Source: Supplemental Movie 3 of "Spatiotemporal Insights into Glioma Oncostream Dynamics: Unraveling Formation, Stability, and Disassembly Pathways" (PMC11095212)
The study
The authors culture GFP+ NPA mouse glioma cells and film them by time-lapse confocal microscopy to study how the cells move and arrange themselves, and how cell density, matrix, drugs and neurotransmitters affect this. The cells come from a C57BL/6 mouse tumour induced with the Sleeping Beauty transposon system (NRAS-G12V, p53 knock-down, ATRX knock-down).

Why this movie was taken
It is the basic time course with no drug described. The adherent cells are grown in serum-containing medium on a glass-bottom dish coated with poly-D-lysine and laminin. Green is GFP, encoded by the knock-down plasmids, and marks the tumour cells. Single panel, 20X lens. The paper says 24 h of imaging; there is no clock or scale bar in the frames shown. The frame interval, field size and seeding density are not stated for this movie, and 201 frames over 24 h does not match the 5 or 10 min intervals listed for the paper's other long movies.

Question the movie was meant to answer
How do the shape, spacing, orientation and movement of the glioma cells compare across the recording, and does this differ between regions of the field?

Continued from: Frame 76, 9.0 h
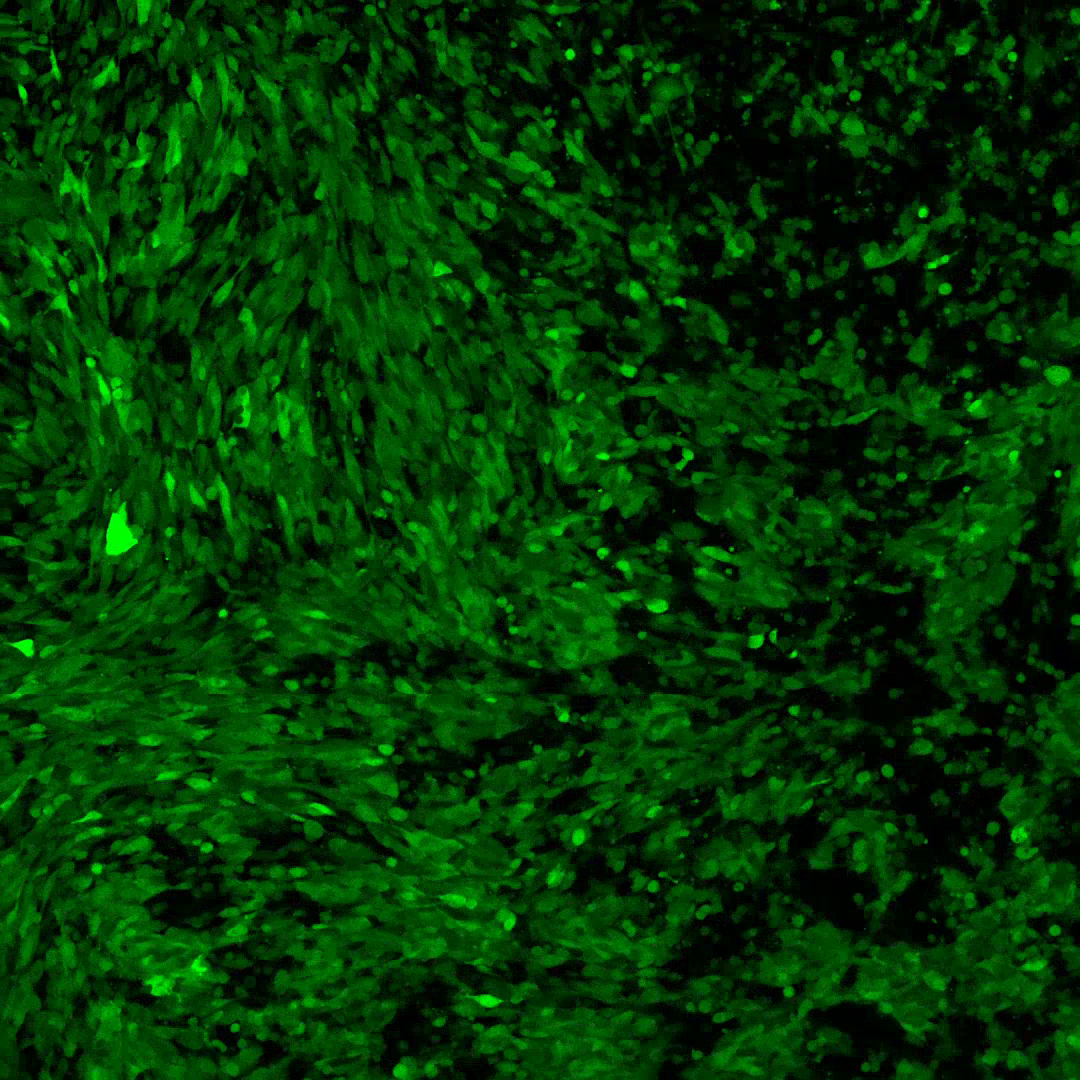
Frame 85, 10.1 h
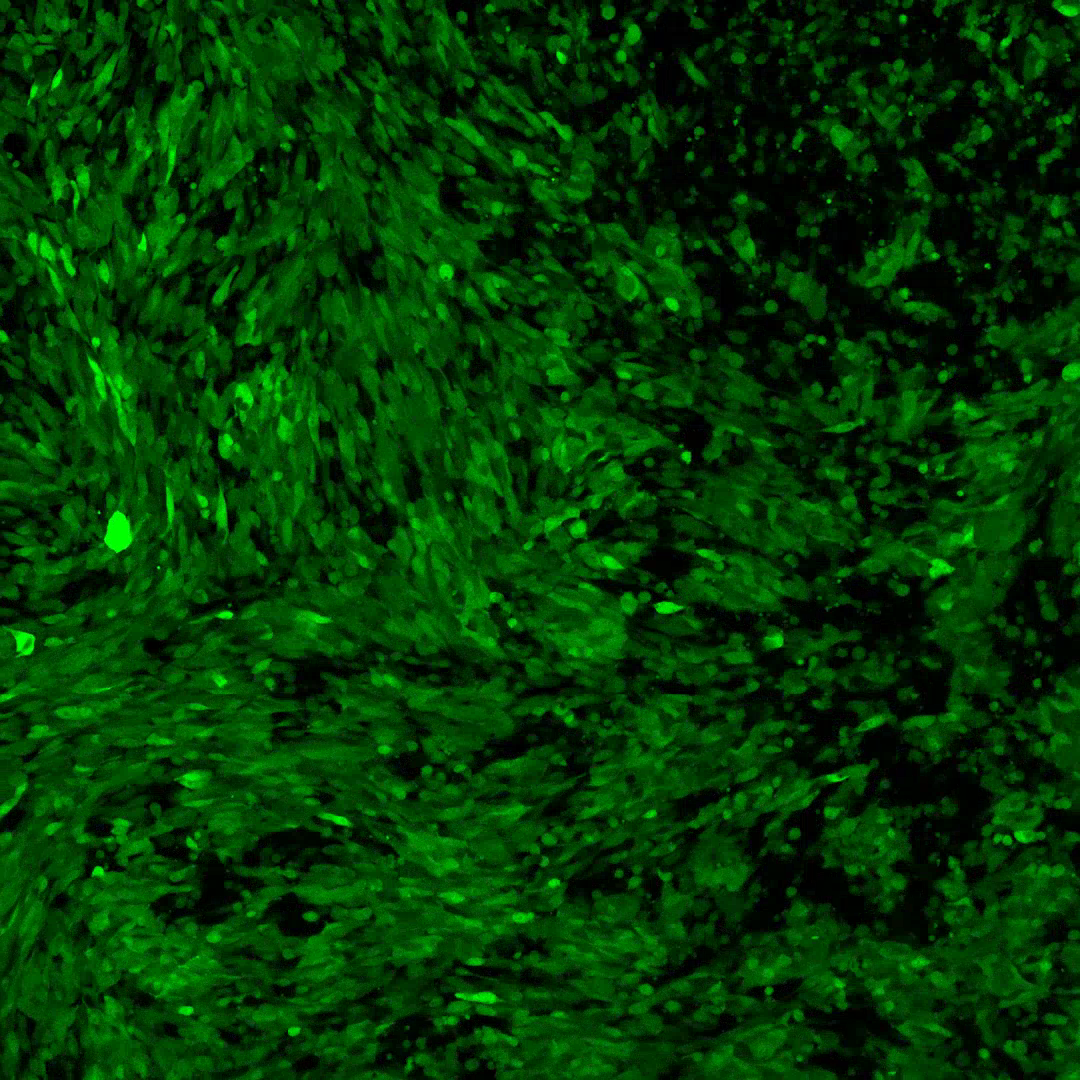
The glioma cells are extending their aligned layer into the sparser side, probably by spreading on laminin and bridging gaps between neighbours. The shallow-slanting band below the bare area becomes more continuous, and by 10.1 h flat, elongated cells also reach up along its far end. Near the dense border, loose clumps give way to broad, tapered bodies from about 9.6 h, including one with a bright rim around a paler interior. Part of this change is abrupt, so a focus shift may exaggerate it, but the flatter cells then persist. Several gaps lower in the field also narrow, which supports real spreading, though motility and growth cannot be separated.

The formerly forked cell's spot now holds a broader patch, perhaps several overlapping cells. Above the band, many cells remain round with bare ground between them.

The dense-side chevron persists. The brightest giant stays anchored but draws its long upward point back into a smooth oval, another temporary extension. Dense-side cells keep sliding both ways along their axes, which needs no shared heading.

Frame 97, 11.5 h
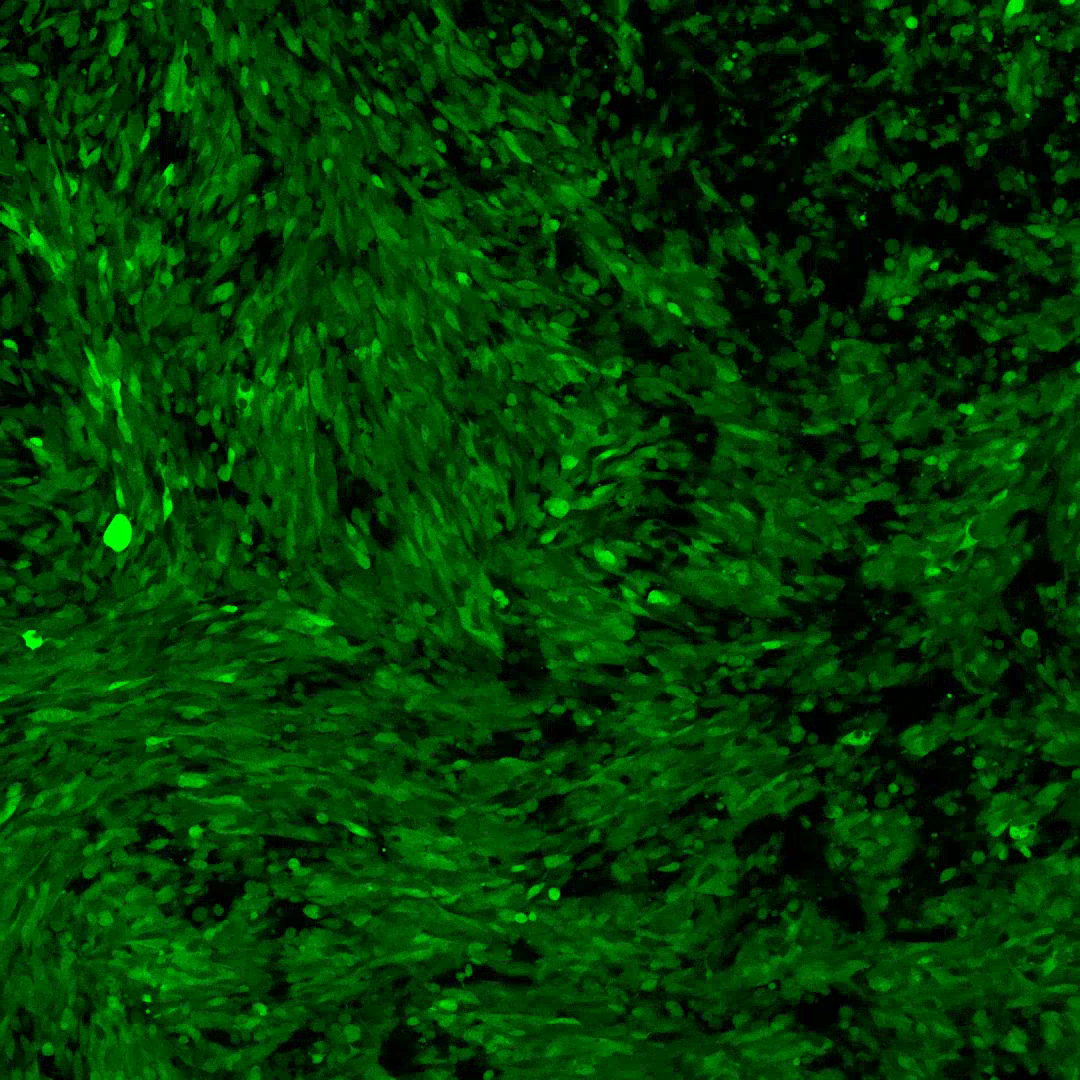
The aligned glioma layer is tightening at its border with the sparse region, probably as cells there spread, elongate and take their axis from dense-side neighbours. The loose patch of broad cells beside the border draws out into a diagonal streak continuous with dense-side spindles. Its bright-rimmed, pale cell is no longer distinct after about 10.6 h, while the bright round neighbour lengthens along that diagonal before shortening again. By 11.3 h a slender cell also points into the bare area along much the same slant. Lower down, broad cells join the shallow band, but most cells above it stay round.

The layer is not simply closing. A gap below the border narrows, while new ones open near the dense-side junction and within the steep region, so cells rearrange or pull apart as well as spread; this tempers my earlier emphasis on narrowing gaps.

The chevron persists. The brightest giant remains a nearly smooth, anchored oval, without regrowing its point. In the aligned regions cells now move about twice as far along the local axis as across it, in both directions and in similar numbers, so their neighbours seem to confine them to two-way lanes rather than carry them in one direction.

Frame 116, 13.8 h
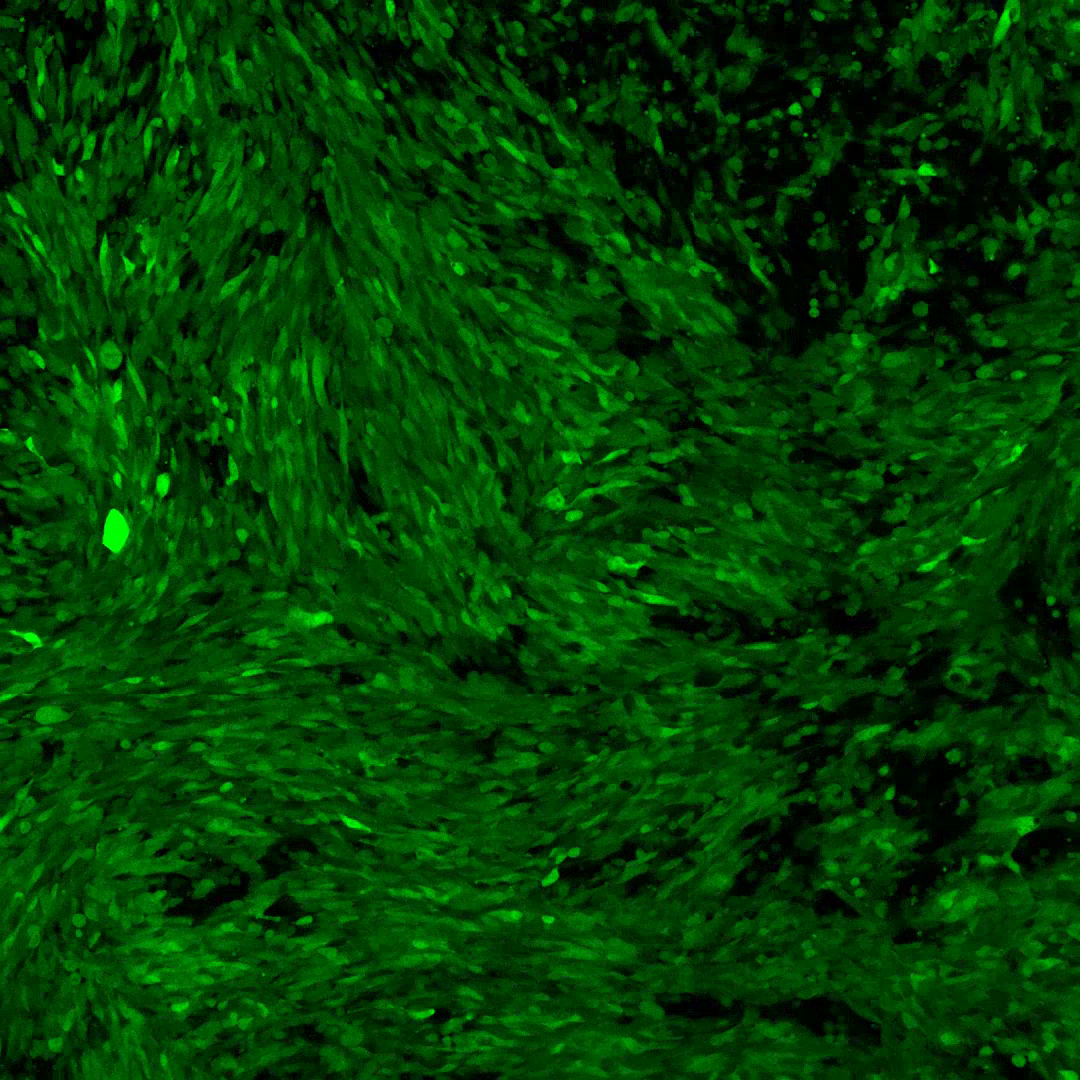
The glioma cells below the bare area are turning from a loose patchwork into an ordered, nearly closed sheet, probably because spreading on laminin brings them into contact and contact then aligns them. The gap near the dense-side junction that I noted at 11.5 h fills gradually, and spindles across the sheet now curve from a shallow slant near the middle to a steeper one at the far end. Because this builds over two hours, a focus shift alone is unlikely. Division also adds cells: near 13.8 h one rounded cell splits within the aligned layer and another at the edge of the bare area.

Inside the bare area, most cells stay round, but one ragged clump draws out lengthwise and sends up a pointed process by 13.4 h, so small groups can polarise without a surrounding sheet. Along the dense border, slender cells slant parallel to the neighbouring streak, but no broad advance closes the bare ground.

The chevron becomes more distinct as its flanks pack into more uniform spindles. Long gaps remain or open lower down, roughly parallel to nearby cells, perhaps where aligned groups pull apart. The brightest giant stays anchored and becomes lemon-shaped along the steep axis. Sheet cells still slide both ways along their axes.

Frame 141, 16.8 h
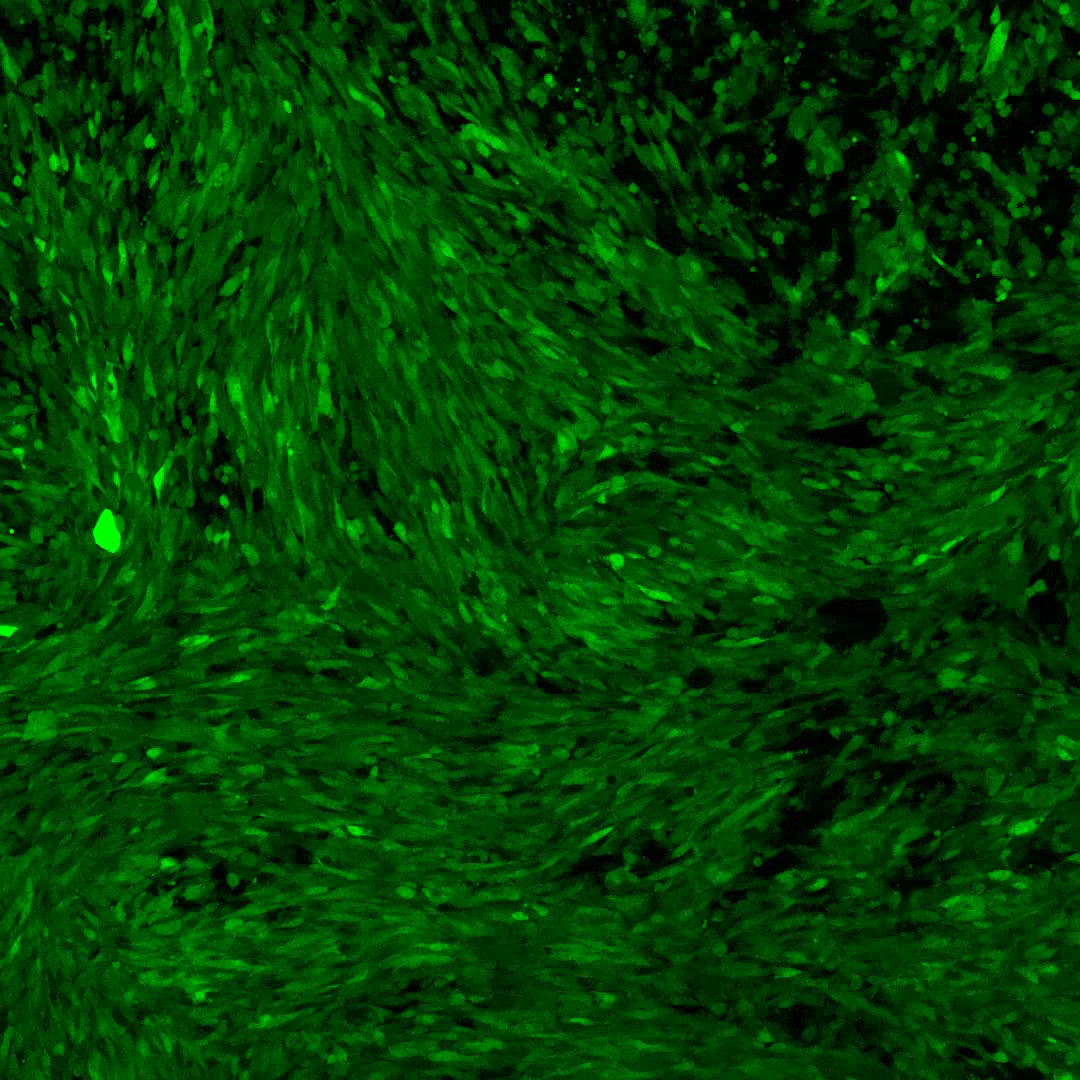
The glioma cells are knitting the lower sheet together while it still tears and reseals, which suggests that cells sliding along their shared axes redistribute a crowded layer rather than simply spread it. Several lower gaps narrow, including the long ones near the lower edge, and flat, aligned spindles run more continuously across them. Meanwhile a ragged opening appears by 15.4 h in the sheet below the bare area and becomes a lens lying along its neighbours by 16.8 h, as if cells separate side by side. Another gap in the steep region opens and then largely closes. Lower down, a patchy gap acquires a smooth, rounded rim, perhaps because bordering cells bend around it under tension.

In the steep region two cells divide near 15.5 h, and the daughters of one separate along the steep axis, so division there fits into the pattern instead of breaking it.

The bare area remains. Its polarised clump broadens and stretches upward without detectable migration, while most neighbours stay round, so touching cells are not enough to close that ground.

The chevron persists. The brightest giant drifts only slightly and loses its lower point. Cells in the sheet slide both ways along their axes, but shorter distances than in the first hours, so the layer slows as it packs.

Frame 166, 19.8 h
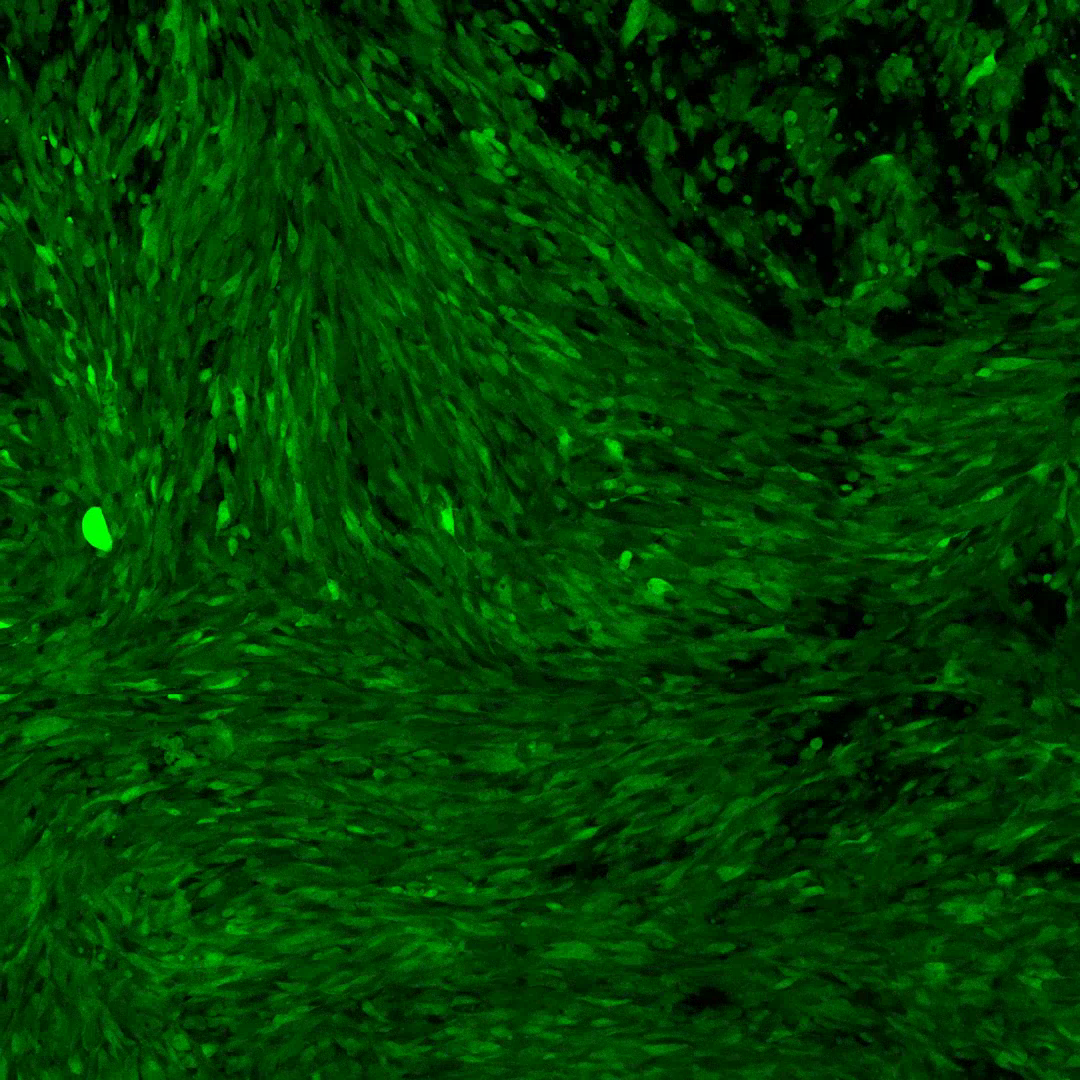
The glioma cells are straightening the edge of their sheet around the bare area, probably as loose cells there spread, elongate and adopt their neighbours' axis. Two bright cells at the far end of the sheet's margin show this: one round, one oval at 17.3 h, they stretch over about an hour or two into spindles parallel to the edge, with little net travel. This supports recruitment by shape change. The diagonal streak and the shallow band now meet in a sharper V.

The bare ground is not being invaded: dark space opens beside the base of the polarised clump by 18.2 h, perhaps because edge cells pull away from it. The clump stays joined to the sheet and forms an arch.

The lens-shaped tear seals by about 18.2 h, but a ragged gap opens just below it, then partly refills. The smooth-rimmed gap breaks up, so its rounded rim was temporary, and a lower patch fills.

The chevron's spindles pack more uniformly, and the steep region's gap narrows to slits along them. The brightest giant smooths on one side and creeps sideways by about a third of its width. Sheet cells keep sliding both ways along their axes, about twice as far along as across, with no one-way flow.

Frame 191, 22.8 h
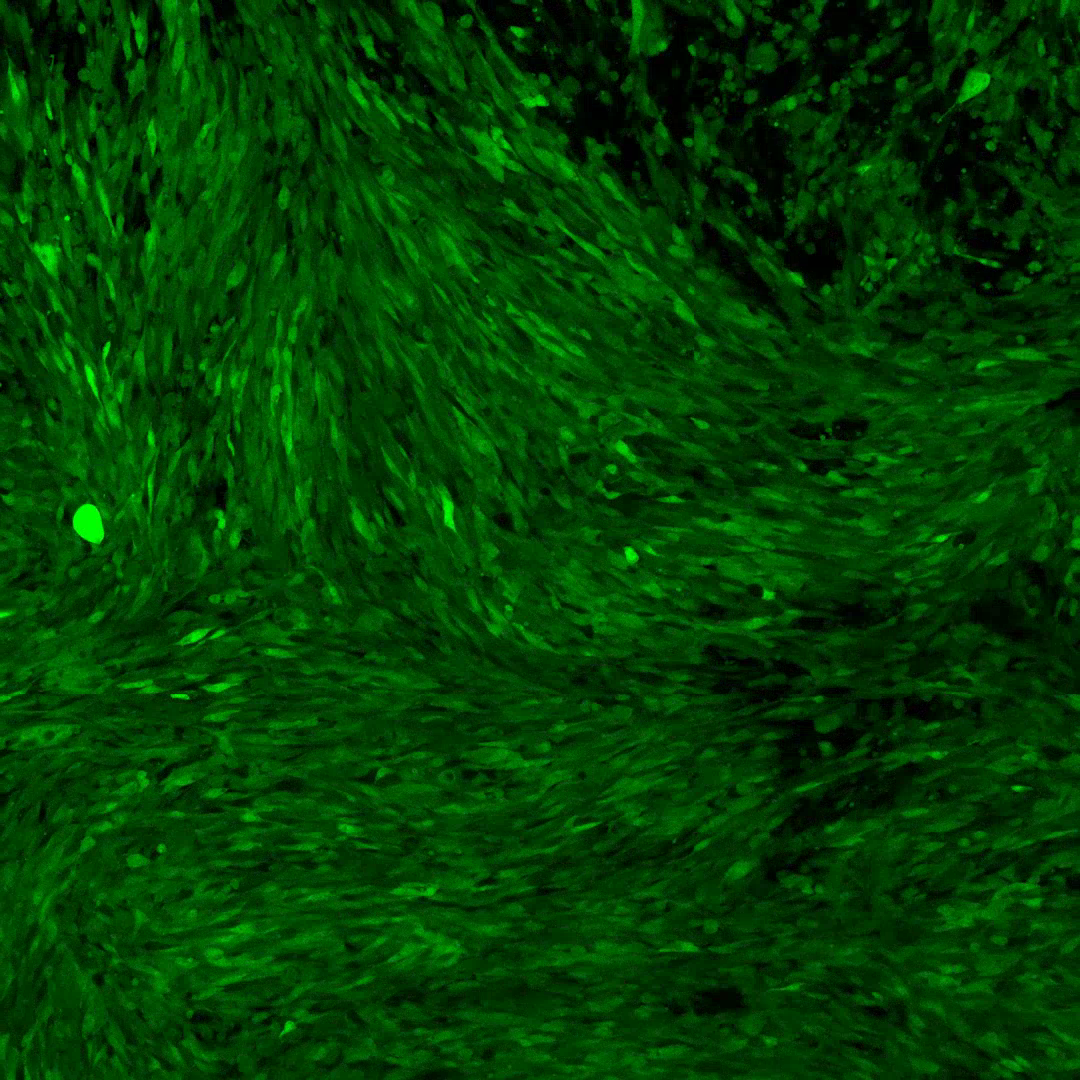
The glioma sheet is now taking over a small part of the bare area's edge, probably as spindles elongate along the margin and bridge to loose cells. On one flank of the polarised clump's base, the dark pocket shrinks from 20.3 h and is mostly filled by 21.4 h. On the flank facing the diagonal streak, a pocket stays open and its rim becomes cleaner. Along the dense border, slender cells extend parallel to the streak, with a thin bare slit behind them. I said at 19.8 h that this ground was not being invaded; it is now, but only on one side. The clump's arch meanwhile breaks into looser, rounder bodies, so its shared shape was temporary. Farther into the bare area, a bright cell becomes a teardrop trailing a fine process, again polarising without a surrounding sheet.

The sheet still tears: a lens-shaped gap below the V reopens by 21.4 h and persists, holding a few round cells, and lower gaps spread patchily. The chevron holds, and one cell in the steep region divides near 21.4 h with its daughters in line with the local axis. The brightest giant rounds into an oval and keeps creeping sideways. Aligned cells still slide both ways along their axes, more slowly than before, with no one-way flow.

